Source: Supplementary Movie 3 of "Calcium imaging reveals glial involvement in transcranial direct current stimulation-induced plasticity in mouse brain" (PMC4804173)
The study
The authors apply transcranial direct current stimulation (tDCS, a weak current passed through the skull) to mice and use calcium imaging to ask how brain cells respond.

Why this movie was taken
It shows cortical activity before and during tDCS in an unanaesthetised, head-fixed G7NG817 transgenic mouse. This line expresses the calcium sensor G-CaMP7 (brighter when calcium rises) in astrocytes and some cortical neurons; this wide-field view through the intact skull does not separate the two. The standard protocol is 0.1 mA for 10 min, anode on the skull above the visual cortex, cathode on the neck skin. Left panel: greyscale view of the cortex, apparently the raw fluorescence. Right panel: the same field in pseudocolour, apparently relative fluorescence change (blue low, warmer colours higher); no colour scale is shown. A dark elongated object at lower right is not labelled. The printed clock runs from -9.90 s (labelled 'Spontaneous') to 30.00 s (labelled 'tDCS'), with 0 s presumably the current onset. Acquired at 10 Hz, replayed at 30 Hz. No scale bar.

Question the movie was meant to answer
Does the cortical calcium signal differ between the spontaneous and tDCS periods, and if so, when and where?

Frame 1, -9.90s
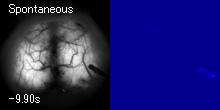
The two cerebral hemispheres of an awake mouse are seen through the intact skull, separated by a dark midline where the superior sagittal sinus probably runs. Blood in the branching surface vessels absorbs light, so they stand out dark against the G-CaMP7 fluorescence of astrocytes and some neurons.

These two cell types raise calcium differently. Firing neurons admit it through voltage-gated channels and synaptic receptors within milliseconds. Astrocytes largely release it from internal stores through Gq-coupled receptors and IP3, over seconds. In awake mice, noradrenaline released during arousal can drive such astrocyte rises across wide areas of cortex at once. The experiment asks whether a weak current, with its anode above visual cortex, changes calcium locally or widely, and how quickly. Each pixel here pools both cell types, so timing and spread can only hint at the source.

At the start of the spontaneous period, the cortex is at baseline: the relative-change map is almost uniformly low in both hemispheres. The faint streak lies along the unlabelled dark object and is probably not a tissue response. The object is probably the anode wire, since a later study with this mouse line and protocol used a stainless wire on a roughly 2 mm gel patch above primary visual cortex [PMC6751370]. Brightness differences in the raw view reflect sensor expression, illumination and skull clarity as well as resting calcium, so they do not map activity. One quiet frame cannot show how much calcium normally fluctuates.

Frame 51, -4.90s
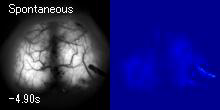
The awake cortex is not silent without current: calcium begins to rise weakly in both hemispheres before tDCS. After about four seconds near baseline, the G-CaMP7 signal becomes faintly visible around -5.7 s and is stronger and broader by -4.9 s, while the midline stays low. The patches are uneven, centred differently in the two hemispheres.

Near-simultaneous activity on both sides suggests a shared drive rather than a wave spreading from one site. Callosal connections and common thalamic input can synchronise neurons across hemispheres, and a brief arousal could recruit neurons first and astrocytes later through noradrenaline. A build-up over about a second fits either summed neuronal firing or the start of an astrocyte rise. The streak along the dark object also brightens, but the vessels do not shift, so it more likely picks up light scattered from the active tissue than a movement of the head. Blood-volume changes could also alter fluorescence. Any tDCS response must be judged against this fluctuation.

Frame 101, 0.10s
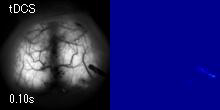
The spontaneous calcium rise ends on its own and the cortex returns to baseline before the current starts. Both hemispheres have dimmed almost completely by -4.1 s and are flat by -3.2 s, so the whole episode lasted only about two seconds. Calcium pumps and exchangers clear calcium quickly after neuronal firing stops, whereas noradrenaline-driven astrocyte rises in other awake-mouse studies usually last many seconds. The brevity therefore makes a short neuronal burst more likely than the start of an astrocyte rise, though a small movement or blood-volume change is still possible. The streak along the dark object persists, and even brightens at -0.7 s, while the cortex stays nearly flat, supporting an artefact.

At 0.10 s, with tDCS just labelled on, no cortical response is visible. This does not rule one out: G-CaMP7 reports with a lag, weak fields typically shift membrane potential only slightly, and astrocyte store release would probably need seconds.

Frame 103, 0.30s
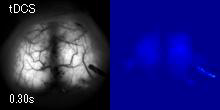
Calcium begins to rise in both hemispheres within about 0.2 s of the labelled current onset. The G-CaMP7 signal is barely above baseline at 0.20 s and clear by 0.30 s, as two broad patches flanking the midline, slightly stronger in the hemisphere nearer the dark object. They appear together, so the cortex again seems to share a drive rather than pass a wave from one site.

This is early for Gq/IP3 store release in astrocytes, which usually lags by about a second or more, so timing alone favours neuronal calcium entry. The current might depolarise neurons directly, but it could also excite skin or other sensory nerves and trigger arousal; noradrenaline released then could recruit astrocytes later. Direct depolarisation looks the weaker option: the authors' movie of a mouse lacking IP3R2, the main astrocyte store channel, shows no rise during the first 1.5 s of current, although that is one mouse with dimmer fluorescence. Increased blood volume usually develops more slowly and tends to dim fluorescence. The vessels show no shift, which argues against movement of the head.

The rise is still weak and resembles the spontaneous episode, so only its timing yet suggests a tDCS effect.

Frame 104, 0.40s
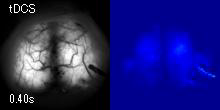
Calcium keeps climbing in both hemispheres and occupies more cortex than 0.1 s ago, so the rise after current onset is building rather than flickering. The G-CaMP7 signal now peaks in a small medial focus in the hemisphere nearer the dark object, where it was already strongest. Weaker signal extends from both patches toward the wider, probably posterior, cortex, and the lateral patch in the opposite hemisphere also strengthens.

Because established patches intensify while their surroundings rise, a stronger shared drive is more likely than a wave travelling out from one site. Summed neuronal calcium entry, blurred by sensor kinetics, could produce this growth; astrocyte store release would still be early. The focus lies away from the dark object, but the anode is not marked, so its position cannot separate direct polarisation from sensory or arousal input. Video compression makes the patch borders unreliable, and the asymmetry could reflect uneven sensor expression.

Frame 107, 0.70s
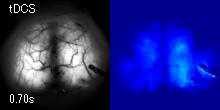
Calcium is now rising fastest in the hemisphere nearer the dark object, and the response has become clearly lopsided. The medial focus seen at 0.40 s strengthens in place while the cortex behind it, probably toward visual areas, catches up. This posterior zone stands out from 0.50 s and by 0.70 s is at least as bright as the first focus. The opposite hemisphere also climbs, but more weakly.

Both sides still rise together, so a shared drive remains likely. The posterior cortex's lag of 0.1-0.2 s suggests regions join with different delays; because the first focus does not move, a travelling wave is not needed. Extra local depolarisation beneath the anode could explain the one-sided gain if the anode lies there, but uneven sensor expression could too.

The steady climb fits accumulating neuronal calcium. It is also nearing the time when receptor-driven store release in astrocytes could begin, and this pooled signal cannot separate the two.

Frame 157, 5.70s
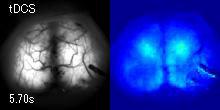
Calcium reaches a first bilateral peak at about 1.0 s and then stays elevated, outlasting the brief spontaneous episode but waxing and waning every one to two seconds. At 1.0 s both medial foci are bright and fluorescence averages about 12% above baseline, roughly three times the spontaneous peak. The signal falls by 2.0 s to broader, weaker activity, returns as paired medial foci with posterior cortex near 3.1 and 4.0 s, dips at 4.6 s, and climbs again by 5.7 s with the widest rise so far, reaching the lateral margins.

The medial foci keep mirrored positions and nearly equal strength, which favours matched areas sharing callosal, thalamic or arousal input over a wave. Posterior cortex stays stronger beside the dark object, clearly so at 1.0 and 4.6 s and only slightly at 3.1 s. A fixed difference in expression would not vary like this, so fluctuating input, perhaps added to local polarisation near the anode, is likelier.

The persistence now allows an astrocyte contribution, probably noradrenaline-driven IP3 release, but dips and recoveries within a second or two suggest that fluctuating neuronal activity is superimposed. Vessel-like dark lines in the map at 2.4-4.0 s, without any shift of the vessels, suggest that blood volume also shapes the signal.

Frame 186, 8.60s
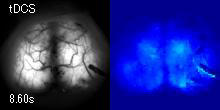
Calcium surges to its strongest level so far, then subsides while the current stays on. Both medial foci peak together at 6.0 s, with posterior and lateral cortex cresting at the same time or within about 0.3 s. Much of that surge is lost by 6.7 s, especially around the margins, and the rest fades slowly to 8.6 s without reaching baseline.

A steady current should not by itself produce such a peak and decline, so changing network or arousal state probably shapes the response. The fast phase fits a synchronous neuronal burst ending, with pumps and exchangers clearing calcium. The slower tail could be astrocyte calcium returning to stores through SERCA pumps, or neuronal firing tapering off; the pooled signal cannot decide. Blood volume rising after the burst may deepen the dimming.

The medial foci fade more than the posterior cortex nearer the dark object, which becomes comparably bright by 8.6 s. That one-sided persistence might reflect local polarisation, but the bright streaks beside it suggest some artefact.

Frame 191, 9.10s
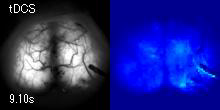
Cortical calcium is probably only easing down a slow decline here, although the signal appears to hold a weak plateau until 9.0 s and then step lower. The G-CaMP7 signal lifts by about 1% of baseline at 8.7 s and drops by about 1.6% within one frame at 9.1 s, by similar amounts in both hemispheres and in the glow outside the cortex. Calcium clearance should not be that fast or that uniform, so a change in light level or video encoding is the likelier cause of both steps. Beneath them the cortex remains well above baseline, and the medial foci, lateral patch and posterior cortex keep their places.

An elevation that outlasts the burst by nearly three seconds is compatible with slow astrocyte clearance, but low-level neuronal firing would look the same.

The posterior spot nearer the dark object takes the same step down as its neighbours and remains the brightest part of the cortex. It therefore follows the tissue rather than ignoring it, which leaves local polarisation near the probable anode open, though the sharp streaks beside it are hard to read as biology.

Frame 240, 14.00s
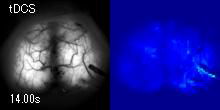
Cortical calcium drains slowly while the current is still on, so the first response is largely transient, but the cortex does not return to its starting level. The G-CaMP7 signal fades in both hemispheres from 9.1 s to about 13.1 s, when fluorescence is still about 6% above baseline: roughly a third of the peak near 6 s, and nearly twice the spontaneous peak. The broad medial foci sink into their surroundings without spreading.

The spontaneous episode collapsed in under a second; this decline takes about four and is smoother than the earlier bursts. That fits astrocytes slowly re-storing calcium as an arousal signal such as noradrenaline wanes, although tapering neuronal firing or a blood-volume change remains possible.

By 14.0 s the medial focus opposite the dark object brightens slightly, with only a faint change elsewhere. It may be a small new burst of neuronal activity, but it is too weak and brief to interpret on its own.

The posterior spot nearer the object dims too and stays above its mirror area, so calcium near the probable anode may be clearing more slowly. The thin streaks persist along high-contrast edges, where they may be optical.

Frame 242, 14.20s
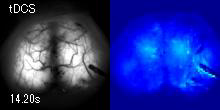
Calcium surges again in both hemispheres. Within 0.2 s, the medial focus opposite the dark object strengthens and its mirror partner catches up, each gaining roughly 9% of baseline fluorescence. The lateral patch in that opposite hemisphere and the posterior cortex follow more weakly.

This speed points to synchronous neuronal firing, with calcium entering through voltage-gated channels and synaptic receptors; astrocyte store release would probably build more slowly. The foci recur in place, so the same paired areas seem to be re-recruited through callosal or common input. The focus that now leads is the one that brightened faintly at 14.0 s, so that brightening was probably part of the same event, but the head start is too slight to establish which side leads.

If the current is steady, no new step triggers this burst. It is probably network- or arousal-driven, perhaps made likelier by tDCS, and similar spontaneous bursts cannot be excluded. The streak beside the object changes much less than the cortex and the vessels do not shift, arguing against movement as the main cause.

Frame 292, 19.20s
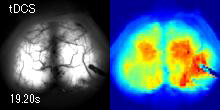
Calcium builds in steps and then surges across both hemispheres. The burst at 14.2 s begins this second response: the medial foci peak at 14.4 s and partly relax by 15.0 s, but posterior cortex and the tissue around the dark object go on rising, so mean fluorescence holds near 15% above baseline instead of returning to the earlier trough of about 6%. The foci grow again by 15.9 s, a higher step of about 22% is reached near 16.7-17.2 s, and the signal dips slightly before nearly the whole dorsal cortex jumps between 18.4 and 19.2 s. The raw fluorescence brightens too.

Paired foci growing in place still favour a shared drive. Dips and jumps within a second suggest neuronal bursts, while the five-second accumulation leaves time for noradrenaline to drive Gq/IP3 store release in astrocytes, probably adding a widespread component. Neurons alone remain possible. Signal at the midline and beyond the cortical edge is probably scattered light.

The cortex around the dark object rises most, consistent with extra local drive near the probable anode, though its sharp streaks remain suspect. Delayed by 19 s under current, the surge suggests a brain-state change rather than direct polarisation alone.

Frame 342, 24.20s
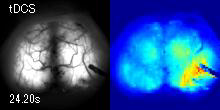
The cortex reaches its largest calcium rise so far, then loses about half of it within roughly three and a half seconds while the current stays labelled on. Both hemispheres peak together near 20.4 s, at an average of about 40% above baseline, and fall to about 21% by 23.9 s, still above the whole of the first peak near 6 s. This broad crest and multi-second decline strengthen the case for an astrocyte component, probably noradrenaline-driven Gq/IP3 release followed by SERCA reuptake into stores. Waning neuronal firing could look similar, and blood volume rising after the peak may speed the dimming. The view reaches full brightness over the best-expressing cortex and near the object at the crest, so the true peak there is probably higher.

The medial foci lose signal before posterior cortex on both sides, so areas recover at different rates. Posterior cortex beside the dark object stays brightest, consistent with longer local drive if the object is the anode lead, though its jagged edges remain suspect. Its broad rise and fall with the rest make displacement alone an unlikely explanation.

By 24.2 s the paired medial foci re-emerge, perhaps a small new neuronal burst.

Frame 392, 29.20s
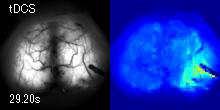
The cortex-wide calcium rise winds down under continuing current, leaving both hemispheres raised and the side of the dark object more so. The paired foci strengthen just after 24.2 s, and a small bilateral burst peaks across the cortex by 24.6 s before blurring into a broader elevation by 25.0 s. That burst fits brief neuronal firing on top of a slower decline, perhaps astrocytes returning calcium to stores, although tapering firing or blood volume could also shape it.

The later steps are harder to read as calcium. The signal drops at 25.1 s, lifts at 26.6 s, drops at 27.1 s and lifts slightly at 28.8 s, each largely within one frame and across the whole field, which is faster than clearance should allow, so light level or video encoding probably contributes. The underlying trend is still downward.

The opposite hemisphere remains about 12% above baseline, while posterior cortex is raised by about 23% beside the dark object against 12% opposite. A shared drive has therefore waned without ending, and a more persistent local component stands out. Sustained depolarisation or astrocyte calcium near the probable anode could explain it. Its straight medial border might mark the edge of the electrode gel; optical change could contribute, while the very small shift of the vessels could matter only at sharp edges. In this one trial, tDCS accompanies larger, recurrent, bilateral rises than the brief baseline shows.

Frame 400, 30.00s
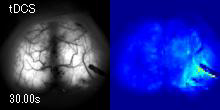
A brief, local calcium burst flickers through the hemisphere opposite the dark object, then that side sinks closer to baseline than at 29.20 s. The G-CaMP7 signal rises at an anterior-medial focus, probably frontal or motor cortex, and in a lateral patch by 29.3 s, persists to 29.5 s, and largely fades by 29.7 s. Such brevity fits neuronal firing rather than astrocyte store release. The anterior focus has no clear mirror partner, so activity need not always recruit matched areas. The surrounding signal drops within one frame at 29.6 s, faster than calcium clearance should allow, so light level or video compression probably contributes.

Cortex beside the object stays raised but dims, and a faint central patch in that hemisphere brightens by 30.0 s. At the end the opposite hemisphere is still about 9% above baseline and the object's hemisphere about 14%, so the large rises were transient but left both sides elevated, unevenly. One trial with only ten seconds of baseline cannot establish causation or separate astrocytes from neurons.

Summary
In awake mouse cortex, G-CaMP7 reports neuronal calcium entry during firing together with astrocyte calcium, which in other studies is largely released from IP3-sensitive stores when arousal releases noradrenaline. Before current, both hemispheres stay near baseline except for a weak bilateral rise (about 4% of raw fluorescence) from about -5.7 to -4.2 s, probably neuronal. After labelled onset, calcium rises on both sides within 0.2-0.3 s, early for astrocyte stores. It reaches a first peak at 1.0 s (about 12%), fluctuates, peaks again near 6.0 s (about 17%) and drains to about 6% by 13.1 s. A fast burst at 14.1-14.4 s starts a second response that builds in steps, surges at 18.4-19.2 s across nearly the whole dorsal cortex, peaks near 20.4 s (about 40%) and halves by 23.9 s. Mirrored medial foci recur in place, suggesting shared input rather than a travelling wave. The slow build-up and decline probably include astrocytes. In the authors' movie of a mouse lacking IP3R2, only brief events of up to about 7% appear and no sustained surge develops, although that is one mouse with dimmer fluorescence. At 30.00 s both hemispheres are still raised, most strongly near the dark object, which is probably the anode wire.

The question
Yes for this trial: during tDCS the calcium rises are larger, longer and more widespread than the weak spontaneous episode. The early rise is visible at 0.30-0.40 s, the first peaks come at 1.0 and 6.0 s, and the strongest, cortex-wide response crests near 20.4 s. Both hemispheres participate, especially the medial foci and posterior cortex, so the response is not confined to one site. It waxes and wanes rather than holding one level, but does not return fully to baseline: about 6% remains at 13.1 s, and about 9% and 14% in the two hemispheres at 30.00 s. One trial with ten seconds of baseline and no sham cannot establish that current caused the rises, or identify the cells responsible. A later study with this line and protocol also found immediate, large elevations in awake mice, absent under isoflurane [PMC6751370].

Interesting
1. Mirrored medial foci recur at 1.0, 6.0, 14.3 and 19.2 s. These areas may share callosal, thalamic or arousal input, though uneven sensor expression could favour them. Recurrence is certain in this trial; its cause is not. Map sensory areas and expression, then silence callosal or thalamic input.

2. The largest surge comes about 20 s after onset, building from a burst at 14 s. It may reflect a delayed arousal or brain-state change recruiting astrocytes after neurons, and the lack of surges in the IP3R2 knockout movie favours an astrocyte share. The delay is clear in this trial, but its link to current is uncertain. Repeat sham and real trials with pupil and movement tracking, cell-specific sensors, and α1-adrenergic blockade in matched wild-type and knockout mice.

3. At 30.00 s posterior cortex beside the dark object is raised by about 18%, against 8% in the opposite hemisphere. Local depolarisation or slower astrocyte clearance near the anode is possible. Vessels shift far too little for movement to explain the broad zone, but an optical change in the electrode gel or skull may contribute. Confidence in a biological cause is moderate. Move the electrode, reverse polarity and image a calcium-insensitive fluorophore alongside haemoglobin absorption.

